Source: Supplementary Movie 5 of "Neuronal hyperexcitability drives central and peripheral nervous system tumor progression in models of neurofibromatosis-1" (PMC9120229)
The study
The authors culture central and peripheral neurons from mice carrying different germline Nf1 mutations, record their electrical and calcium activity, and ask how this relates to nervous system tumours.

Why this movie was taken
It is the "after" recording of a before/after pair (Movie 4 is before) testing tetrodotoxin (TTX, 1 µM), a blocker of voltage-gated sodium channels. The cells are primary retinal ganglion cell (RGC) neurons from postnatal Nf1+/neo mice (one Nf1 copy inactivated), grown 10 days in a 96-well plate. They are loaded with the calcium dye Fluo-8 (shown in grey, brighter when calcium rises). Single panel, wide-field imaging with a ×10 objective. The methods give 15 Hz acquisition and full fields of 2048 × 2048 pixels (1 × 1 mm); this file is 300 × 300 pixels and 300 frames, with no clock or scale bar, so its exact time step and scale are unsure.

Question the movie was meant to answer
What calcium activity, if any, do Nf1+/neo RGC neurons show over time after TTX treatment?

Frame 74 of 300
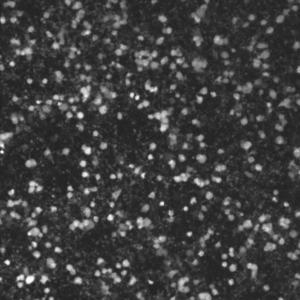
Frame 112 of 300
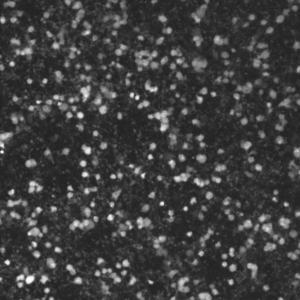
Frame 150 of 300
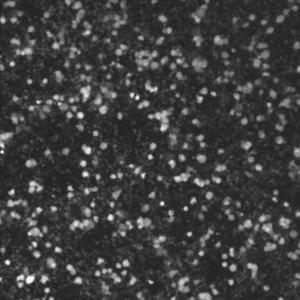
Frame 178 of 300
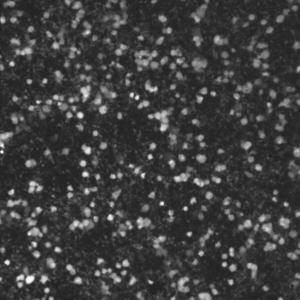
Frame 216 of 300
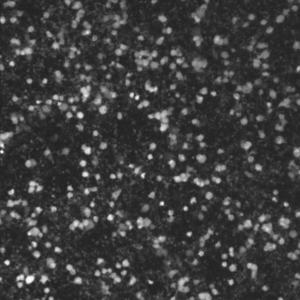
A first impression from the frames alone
Small synchronous calcium events persist in three separate neurons under 1 µM TTX. Seen: the frame-by-frame notes record three faint somata brightening together near frames 56, 64, 76, 110, 203, 267 and 294, each time for under about half a second if the file keeps 15 Hz. The largest event reaches about a quarter of their pre-drug size. The sampled contact-sheet frames are too sparse and too faint to show this by eye. Known: TTX at this dose should block most central sodium current but spares calcium channels, vesicle release and gap junctions. Inference: coincidence in separated cells needs a shared drive, so a spike-independent route (weak transmitter release, electrical coupling, calcium spikes) or sodium current that escapes TTX probably still links them. This qualifies a simple reading that all calcium activity in Nf1+/neo RGC neurons depends on TTX-sensitive spikes.

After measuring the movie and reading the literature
Three nearby neurons stay synchronous under tetrodotoxin
In one tetrodotoxin-treated retinal culture, 3 of 18 cells that had pulsed together before the drug still brighten together in small, irregular calcium events about a quarter of their former size; the cause is untested.

The tests that would establish a cause - calcium-channel, receptor and gap-junction blockers, more TTX, electrical recording, a wild-type TTX movie - cannot be run from these files. What follows is an observation in one field, with an untested cause.

Before TTX, eighteen cells pulse together eight times in 300 frames (Movie 4). After it, 3 of those 18 still brighten together (r 0.59-0.71). No random soma triplet in 200,000 and no time-shifted version in 5,000 does as well (weakest pair at most 0.27 and 0.29), and spaced cell-free spots reach only 0.32 per pair. The signal does not follow whole-field brightness or motion. Five of the seven named events (76, 110, 203, 267, 294) exceed every control triplet; 56 and 64 do not. The evidence is collective: judged cell by cell, only frame 267 passes in all three. A blind search ranks the trio first, but bright-spot groups come close (0.62-0.65 against 0.68). A fourth cell joins weakly; 12 of 18 show no association. The largest event is about 0.3 of pre-drug size. Clear events last 5-7 frames, probably 3-4 s rather than half a second.

There is no second RGC TTX movie. The one lamotrigine movie has a synchronous trio, 3 of 16 before-active cells, at about a quarter of earlier size. Its shift test is weak because the pulses are periodic, and other cells there pulse out of phase. The DRG pair was unusable.

The interpretation is partly supported: some shared drive is a fair inference, but its route is not shown. I prefer a local spike-independent circuit (about 45%), since the culture is whole dissociated retina depleted only of microglia and intact retina sustains correlated activity in TTX. Residual or TTX-resistant sodium current is a close rival (about 35%): the lamotrigine likeness and residual spikes in Fig. 2K favour it. The trio's compactness supports local coupling but was tested post hoc, and the trio neither led the bursts nor stood apart before drug.

The paper plots zero calcium events for TTX cells (Fig. 2L) under a 4-SD threshold and does not mention residual synchrony in the passages read. Its main conclusion stands: most activity is lost. The nearest known result is TTX-resistant waves in intact adult retina (PMC3812233). What is left as new is a three-cell remnant in one dissociated Nf1+/neo culture, with no demonstrated Nf1 link.

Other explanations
1. Incomplete block or TTX-resistant sodium current in a driver cell, about 35%. For: a few residual spikes in the Fig. 2K TTX raster; TTX-resistant channels suggested in starburst cells; 3 min exposure in the small-molecule Methods; the lamotrigine likeness. Against: saturating TTX dose for sensitive channels; residual MEA spikes look unsynchronised. Not excluded by any measurement here.
2. Melanopsin ganglion cells with gap junctions, about 8%. For: 488 nm light. Against: steady light does not predict discrete irregular events. Untested.
3. Glial or metabotropic slow calcium events, about 8%. For: several-second events; TTX-resistant slow synchrony in striatum. Against: near-zero lag, and the same somata joined the pre-drug network rhythm. Untested.
4. Flicker, motion or compression, about 2%. Against: checks.

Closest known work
Nearest, opened in passages: PMC3812233 - in intact adult mouse retina, disinhibition-induced waves persist less often in 2 µM TTX, and ganglion-cell compound currents are abolished by a gap-junction blocker. Same: correlated retinal activity without TTX-sensitive spikes. Differs: intact adult tissue, drug-induced propagating waves. What is left as new: a 3-cell remnant in one dissociated Nf1+/neo culture.
PMC7759856 (passages): starburst cells, wave frequency unchanged in TTX; intact retina.
PMC3893197 (passages): striatal slices, fewer cells stay in synchronous slow calcium events in 1 µM TTX; other tissue, mGluR5-based, and the authors attribute the correlation to spikes.
PMC10244514 (abstract and reference passages): starburst cells tracer-coupled mainly to ganglion cells before eye-opening.
PMC9988258 (passages): embryonic waves need gap junctions.
PMC2929195 (passages): TTX-resistant sodium channels suggested in starburst cells.
PMC2774513 (passages): spontaneous calcium events in developing ganglion cells; no TTX passage found.
PMC3146487: search result only.

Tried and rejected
Flicker, motion, compression: rejected. Trio leads the pre-drug bursts: rejected, onsets -0.32, +0.47, +0.36 frames. Trio a distinct subgroup before TTX: not supported (0.976 vs 0.961-0.967). Shared small events between pre-drug bursts: not seen (r -0.06 to 0.12 over 66 frames). DRG pair as control: before movie gave a false 146 px shift, mean-image r 0.05, and correlations in the after movie came from first and last frames. Lamotrigine shift test: weak, since pulses are periodic (null maximum 0.76, equal to the observed weakest pair; 99.9th percentile 0.45). First background triplet test, 0.57, replaced by spaced spots. By eye the largest event is not evident.

